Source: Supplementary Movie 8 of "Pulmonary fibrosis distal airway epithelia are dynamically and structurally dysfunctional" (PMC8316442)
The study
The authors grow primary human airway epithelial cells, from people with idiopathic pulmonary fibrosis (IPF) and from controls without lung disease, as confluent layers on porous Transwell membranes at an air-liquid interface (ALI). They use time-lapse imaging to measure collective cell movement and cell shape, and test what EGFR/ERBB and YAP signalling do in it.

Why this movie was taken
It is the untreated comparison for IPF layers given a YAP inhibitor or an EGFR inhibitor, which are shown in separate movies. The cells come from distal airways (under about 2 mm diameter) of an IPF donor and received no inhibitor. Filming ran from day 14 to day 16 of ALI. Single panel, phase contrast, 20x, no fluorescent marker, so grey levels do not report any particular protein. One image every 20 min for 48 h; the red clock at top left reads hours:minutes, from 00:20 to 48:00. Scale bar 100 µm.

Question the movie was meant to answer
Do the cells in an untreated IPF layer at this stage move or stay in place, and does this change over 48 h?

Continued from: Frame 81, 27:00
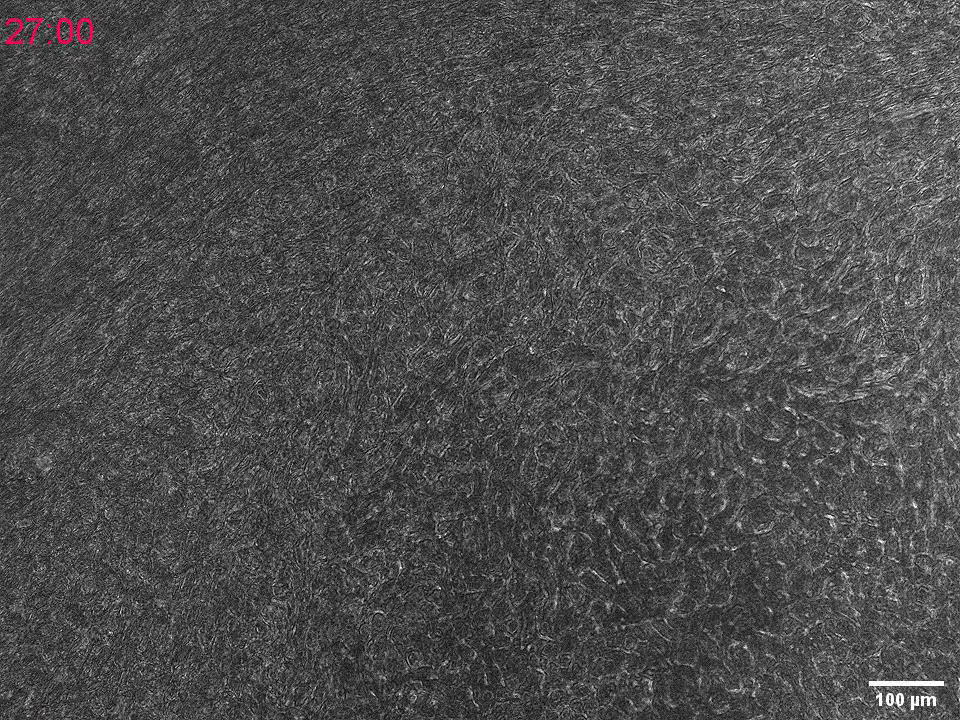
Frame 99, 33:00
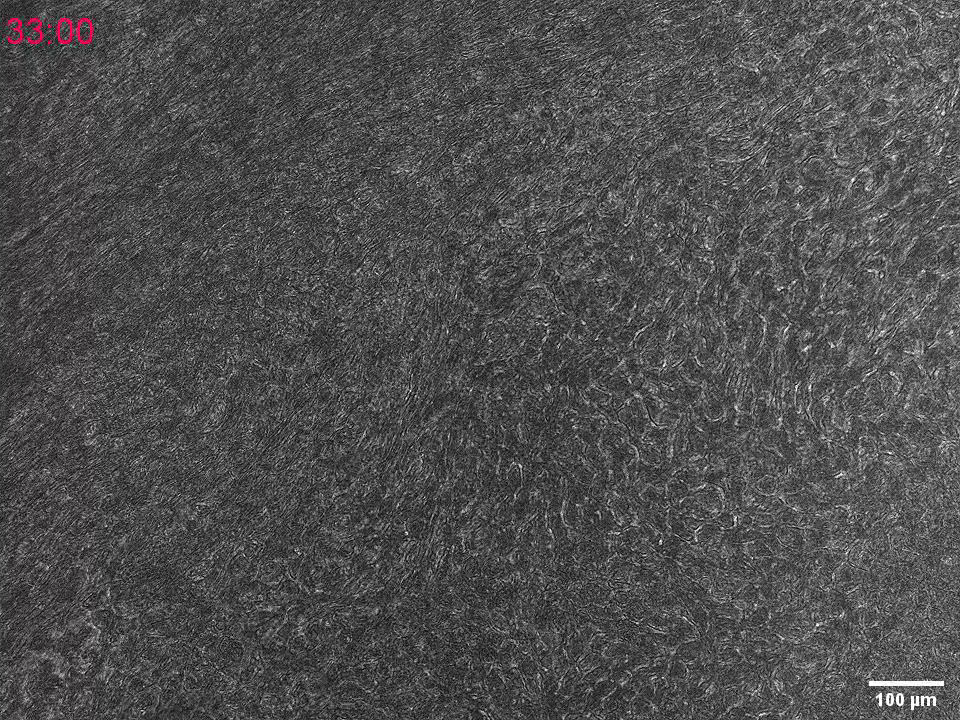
The layer as a whole keeps flowing, but tissue behind the broad-cell stream nearly stops for a time. It slows from about 40 µm per hour at 27:00 to about 10 between 31:40 and 32:20, then sets off again with its sideways direction reversed, at nearly 20 µm per hour by 33:00. Just ahead, the broad cells gain no forward ground from about 27:00 to 30:00, then resume at close to 40 µm per hour, while the far flank flows at 70-80 throughout. Across the field the median falls from about 55 to 40 µm per hour.

Most crosswise borders gathered at 27:00 give way to mixed, rounded outlines with little common orientation. By 32:00 a group of steep, parallel cells appears between the stalled tissue and the fast far flank, and shifts roughly 40-50 µm by 33:00. Those cells are probably being drawn out by that difference in speed. Finer texture now occupies the rear; smaller cells may have moved in, but defocus could look similar.

On the opposite flank, the rear also slows, from about 60 to under 30 µm per hour, and turns sideways. A local arrest that reverses within hours, beside fast flow, looks like the still point of a turning stream rather than lasting jamming. No gap opens.

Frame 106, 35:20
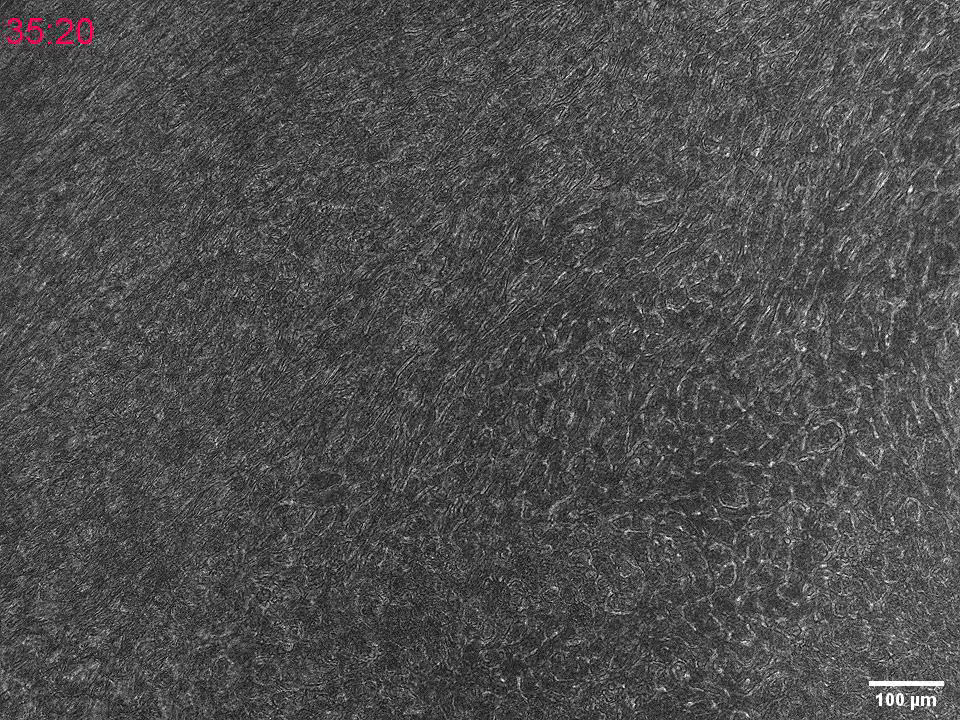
The layer is still flowing, but unevenly: it is being pulled out in two directions. The far side moves forward at 60-70 µm per hour, while the rear slides sideways toward the fine-textured flank at about 30-45. Between them, the middle of that flank almost pauses, at about 15 µm per hour near 33:20-34:00, before joining the sideways movement at close to 40 by 35:20. The field median, about 36 µm per hour at 33:00, is the lowest so far and then begins to recover.

This flow stretches the tissue forward by roughly 5-8% per hour, and cells respond in shape. The steep, parallel cells extend into a longer group reaching the far flank by 34:20, then lean obliquely. Alongside, long oblique cells replace many of the mixed, rounded outlines in the middle of the layer. Stretch and shear are probably drawing cells out and turning them. A closed loop of border behind them moves about 15 µm from 35:00 to 35:20, in step with the tissue around it. Broad, looped borders also reappear at the rear, so the fine texture there was not lasting compaction. No gap opens although the tissue is spreading, so cells are probably flattening or inserting to cover the area.

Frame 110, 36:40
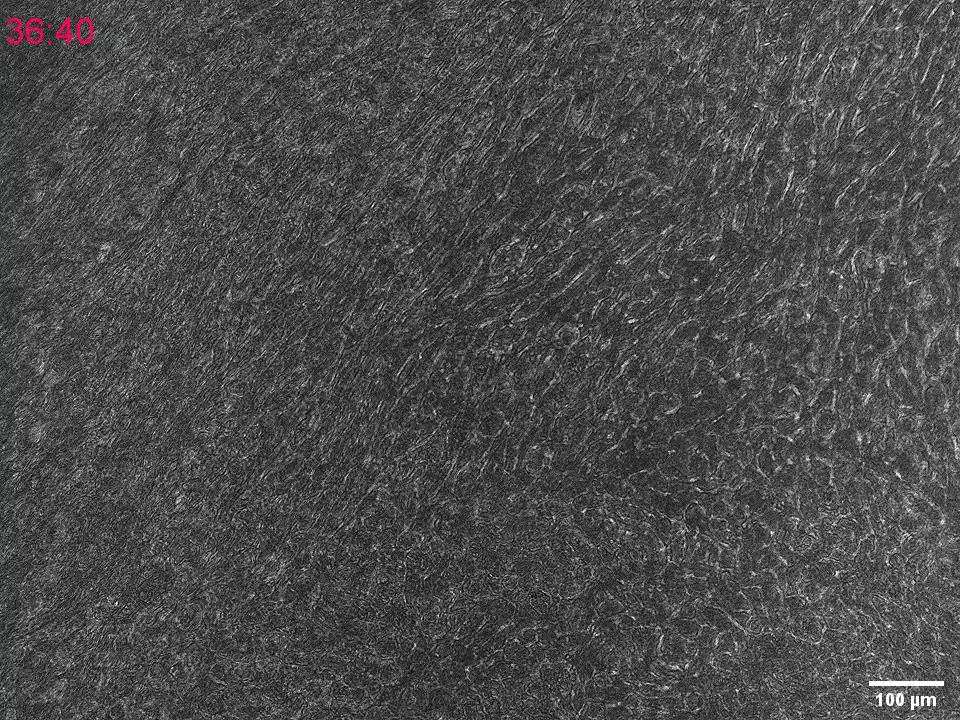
The layer is still flowing and is regaining speed: the field median rises to about 48 µm per hour from roughly 36 at 33:00. That slowing was therefore real but temporary. The closed loop of border followed at 35:20 moves about 40 µm by 36:00, and a fainter loop seen afterwards may be the same one. The tissue around it travels at about 45-50 µm per hour, as much sideways as toward the long-cell band.

Ahead of the loop, a broad fan of long, oblique cells replaces much of the looped and crosswise outlines by 36:20, while steep cells beside it stand out more clearly. The far side is still drawing away from the rear, which stretches the tissue forward by about 6% per hour. The fan's cells lie nearly across their own sideways-forward travel, so stretch probably sets their long axis more than crawling direction does, although sharper focus may be revealing their borders. The loop itself breaks into less distinct segments, so cells there may be changing shape or exchanging neighbours. No gap opens, and cohesion persists.

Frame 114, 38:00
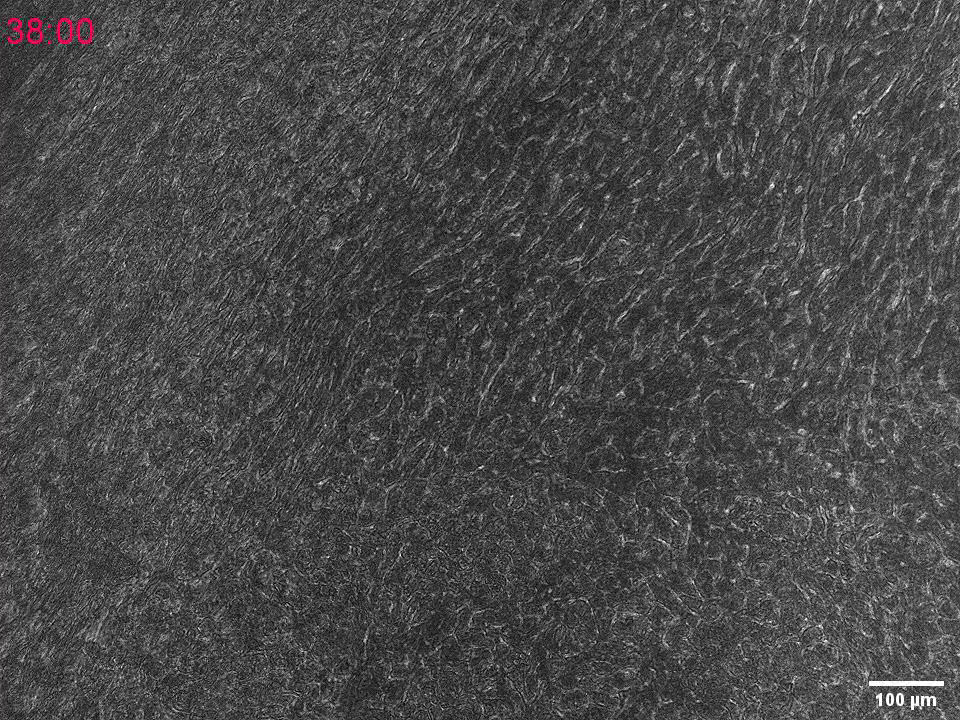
The layer is still flowing steadily, and this interval gives a firmer measure of its pace. A hooked border within the group of steep cells stays recognisable throughout and advances about 70-75 µm in 80 minutes, roughly 55 µm per hour. A U-shaped border some 180 µm away moves at about 60 µm per hour from 37:20 to 38:00, with almost constant spacing. The tissue as a whole moves at a median near 53 µm per hour, which confirms the recovery since 33:00.

Only on this flank does travel come close to the cells' long axes, and by 38:00 the flow there is swinging away from them. Across the middle of the layer, long oblique cells lie almost at right angles to their movement. The alignment is the strongest yet and follows the direction in which the tissue has been stretched over the past hours, so the cells are probably being drawn out by deformation, with junctions keeping them in register. The hook narrows and lengthens while remaining connected, which fits stretch. Ahead, looped outlines replace part of the oblique fan, through shape change, arrivals or focus. The fine-textured flank moves too, at about 45 µm per hour. No gap opens.

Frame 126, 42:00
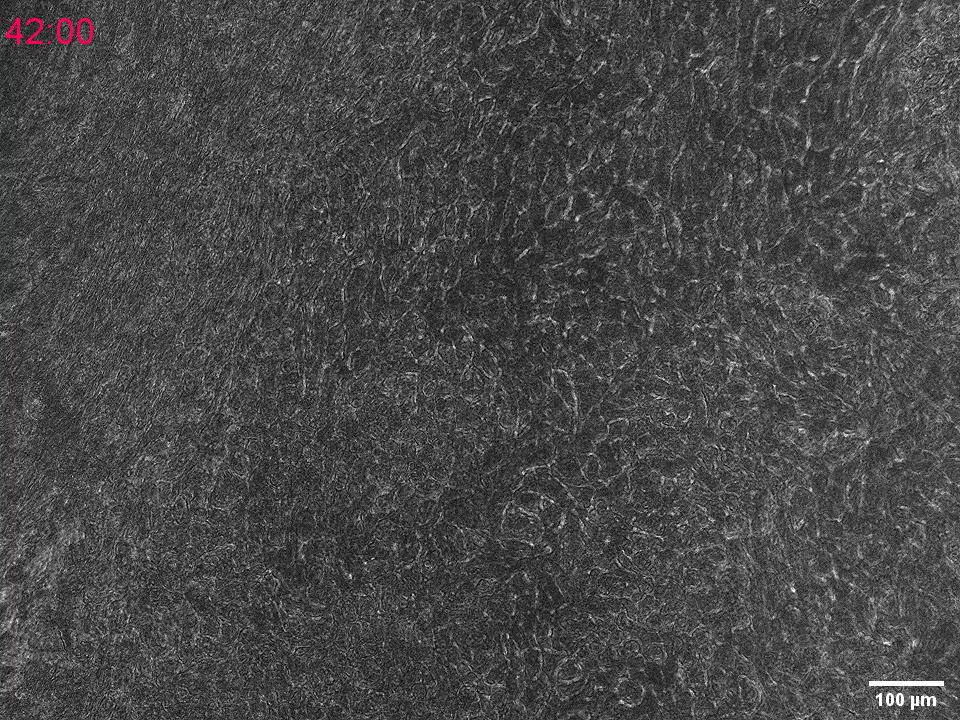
The layer is still flowing, and the stretched stream is giving way to differently oriented tissue. The long, oblique cells behind the far flank persist until about 39:20, then mixed outlines take their place. By 41:20 many borders there slant the opposite way, close to a right angle from the earlier direction. Meanwhile a finely textured, tangled region advances from the rear by very roughly 200 µm in four hours, about 50 µm per hour, which matches the tissue speed there. The fine-textured flank slows, from about 45 to under 30 µm per hour by the end.

The flow has also changed character: tissue that had been spreading now converges, mainly from the sides, by up to about 6% of its area per hour, as the faster side runs toward the slower flank. The loss of alignment fits stretch being released and partly reversed. About a quarter of the tissue in view is new since 38:00, and steep cells are carried ahead toward the far flank, so arrivals contribute too. Some crowding or thickening is therefore likely, although widely rounded borders appear behind the middle by 42:00 and texture alone is affected by focus. The sheet stays closed and moving.

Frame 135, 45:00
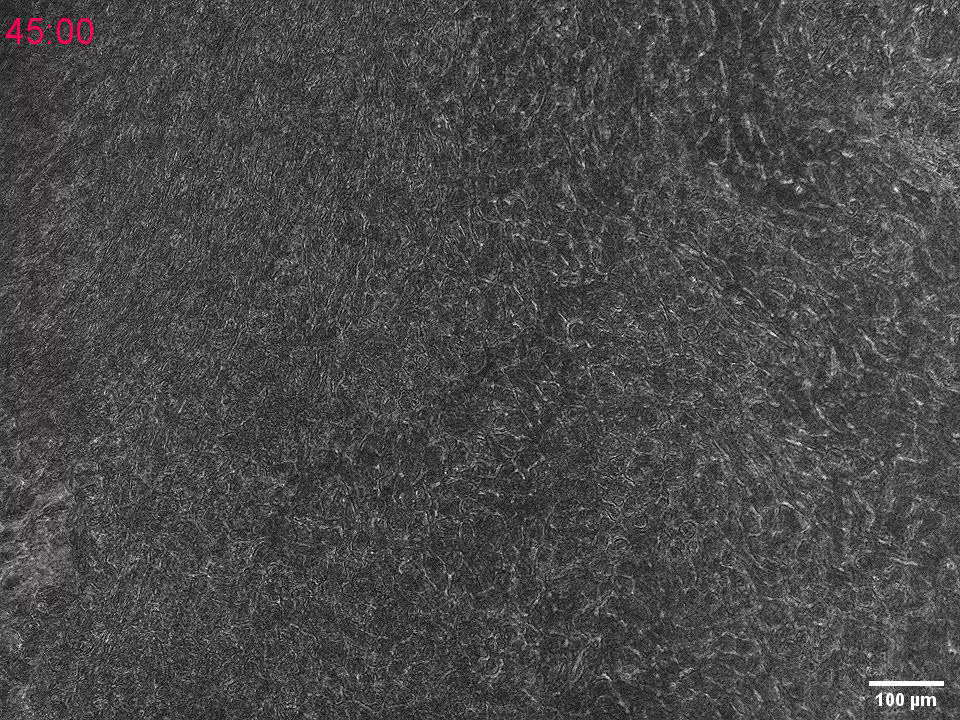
The layer is still flowing but slowing, and oblique cells now form a long, ordered band within the stream. The field median falls from about 49 to 34 µm per hour in these three hours, and the fine-textured flank moves at only 25-30. A small closed ring behind the steep cells moves about 45-50 µm from 42:00 to 43:00, in even steps toward the long-cell flank. A U-shaped border ahead appears to move more slowly, perhaps 30-40 µm per hour from 43:40 to 44:20, which fits the general decline.

A bright speck stays fixed as the borders around it shift, and it has kept the same place since the first hours. It probably sits on the membrane, so the cells are crossing their support and stage drift contributes little.

By 44:00 slanted cells lengthen the band, which meets the steep cells at an angle. Shear or compression between differently moving groups probably aligns them, though arrivals from behind contribute. Rounded borders behind the middle fade, possibly through focus. No gap opens. The slowing is shared by most of the layer, but every part still moves, so it is not arrest.

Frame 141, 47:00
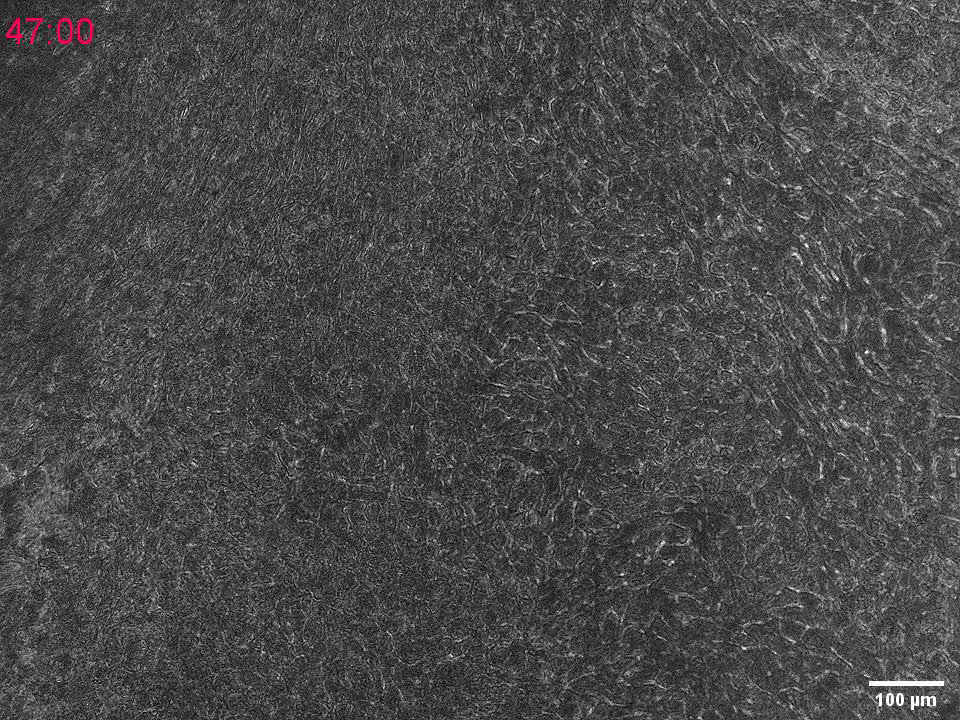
The layer is still flowing and realigning in the last hours, at a lower overall pace: the field median is about 36 µm per hour, roughly half that of the first hours. The two sides now differ. A small ring of border travels obliquely toward the steep cells by about 35-40 µm from 45:40 to 46:20, very roughly 55 µm per hour, like the broad-bordered flank around it, which speeds up from about 40. The fine-textured flank creeps at about 30. On the far flank, a curved group of borders moves at about 35 µm per hour at 45:00 and reaches about 50 by 46:00, so it lags only briefly.

By 47:00 oblique cells replace most of the steep cells ahead, while the ordered band itself stands steeper and curves beside that group. The band's cells lie largely across their travel, which has swung sideways again, so their alignment probably reflects shear and squeezing between parts moving at different speeds, with neighbour exchange and arrivals from behind contributing. Broader, arched outlines also emerge at the rear, partly perhaps through focus. No gap opens, so cohesion persists.

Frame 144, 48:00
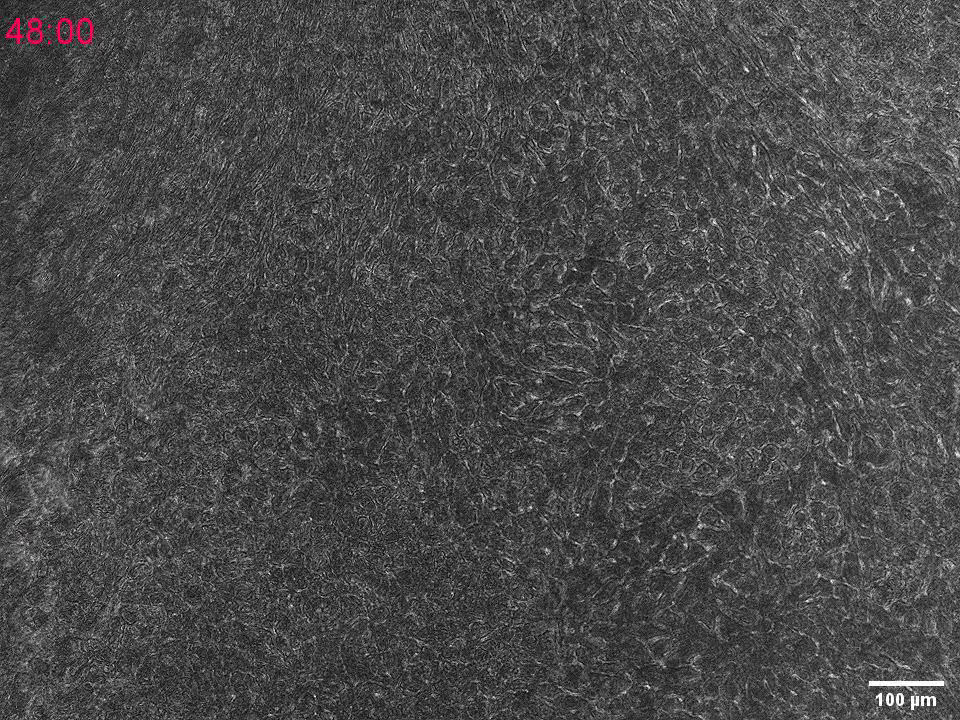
The layer is still flowing as filming ends, so this untreated IPF epithelium shows no lasting arrest in 48 h, but it has slowed. Bright, parallel borders at the head of the ordered band move obliquely forward by about 35-50 µm in the hour. Ahead in the middle of the layer, a ring of border moves about 25 µm from 47:00 to 47:40, very roughly 35 µm per hour. Both fit the tissue as a whole: about 50 µm per hour on the broad-bordered flank, 35 in the middle and 25-30 on the fine-textured flank, with a median near 36 against about 75 in the first hours. The decline was not smooth, since speed recovered after 33:00, so it may be gradual settling or a slow phase of a fluctuating flow.

The band's long, steep alignment breaks up by 48:00, and looped, polygonal outlines become clearer behind and within it. Cells there are probably exchanging neighbours or losing stretch as the curved group beside them also dissolves; sharper focus may contribute. No gap opens, consistent with junctions that remodel under load. Whether EGFR or YAP sustains this motion cannot be told from this film.

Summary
This distal airway epithelium from an IPF donor behaves as a cohesive fluid: cells keep moving while staying joined as a closed sheet. They probably crawl on the membrane and transmit force through junctions that remodel under load; neither process is resolved here, though in other airway cultures unjammed cells elongate into migratory packs with junctions and barrier intact (PMC7542457). The sheet already moves at 00:20 and soon reaches about 75 µm per hour. From about 14:20 broad cells enter behind a band of long cells as the flow fans out, and near 18:00 one corner almost pauses while the broad-cell stream reaches 75-80 µm per hour. The stream bends at 25:20 and turns sideways by 27:00. Tissue behind it falls to about 10 µm per hour at 31:40-32:20, then reverses sideways while the far side still flows at 70-80. The layer is then stretched forward, and by 36:40-38:00 long cells are strongly aligned. It converges again by 42:00, alignment dissolves and partly re-forms, and the last hours run at about 36 µm per hour. No gap is seen.

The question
The cells move; they do not stay in place. On average the tissue travels about 2.3 mm forward in 48 h, more than twice the depth of the field. Stage drift is not the cause: specks that probably lie on the membrane stay put throughout, and neighbouring regions move at different speeds and directions.

Movement does change. The field's median speed is about 75 µm per hour in the first 8 h, 65-70 at 12-24 h, about 43 at 32-36 h, 53 at 36-40 h and 35 in the last 4 h, so it roughly halves, unevenly. The fine-textured flank ends at 25-30 and the broad-bordered flank near 50. Local pauses occur, but there is no lasting arrest. Whether this is gradual settling or fluctuation needs longer filming. In the companion films, the untreated control layer and the IPF layers given either inhibitor barely move, at about 1 µm per hour or less over 6 h after the first hours; they are nearly still from early on, so they show little of a transition. One field from one donor cannot show that this is typical of IPF or depends on EGFR or YAP.

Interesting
First, cell shape records deformation, not travel. Over the whole movie, long axes show no average preference for the direction of movement: they lie across it at 12:20-17:00, along it at 22:00-33:00, and across it again at 36:00-39:00. They do follow the axis along which the same tissue was stretched in the preceding 3-4 h, and this match fades when earlier or later shapes are compared. Moderately confident, since the match is a correlation; test with segmented membranes, strain maps and traction microscopy on soft substrates.

Second, the heading swings from side to side about its forward course: toward the broad-cell flank until 13:00, away until 21:00, back until 34:00, away until 44:00, then back, with larger swings later. This could be swirls passing through the field, as persistent crawling coupled to an elastic sheet can produce (PMC7075903), or an oscillation of about 20 h. Two cycles cannot decide; tile the whole insert for a week.

Third, the visible tissue alternately spreads and converges by several percent of its area per hour, and is replaced about twice, yet no gap opens. Supply from outside the field is more likely than local growth, and cells may flatten and pile up in turn, or lower layers may insert. Low confidence on which; film nuclei and membranes through depth, with division blocked.

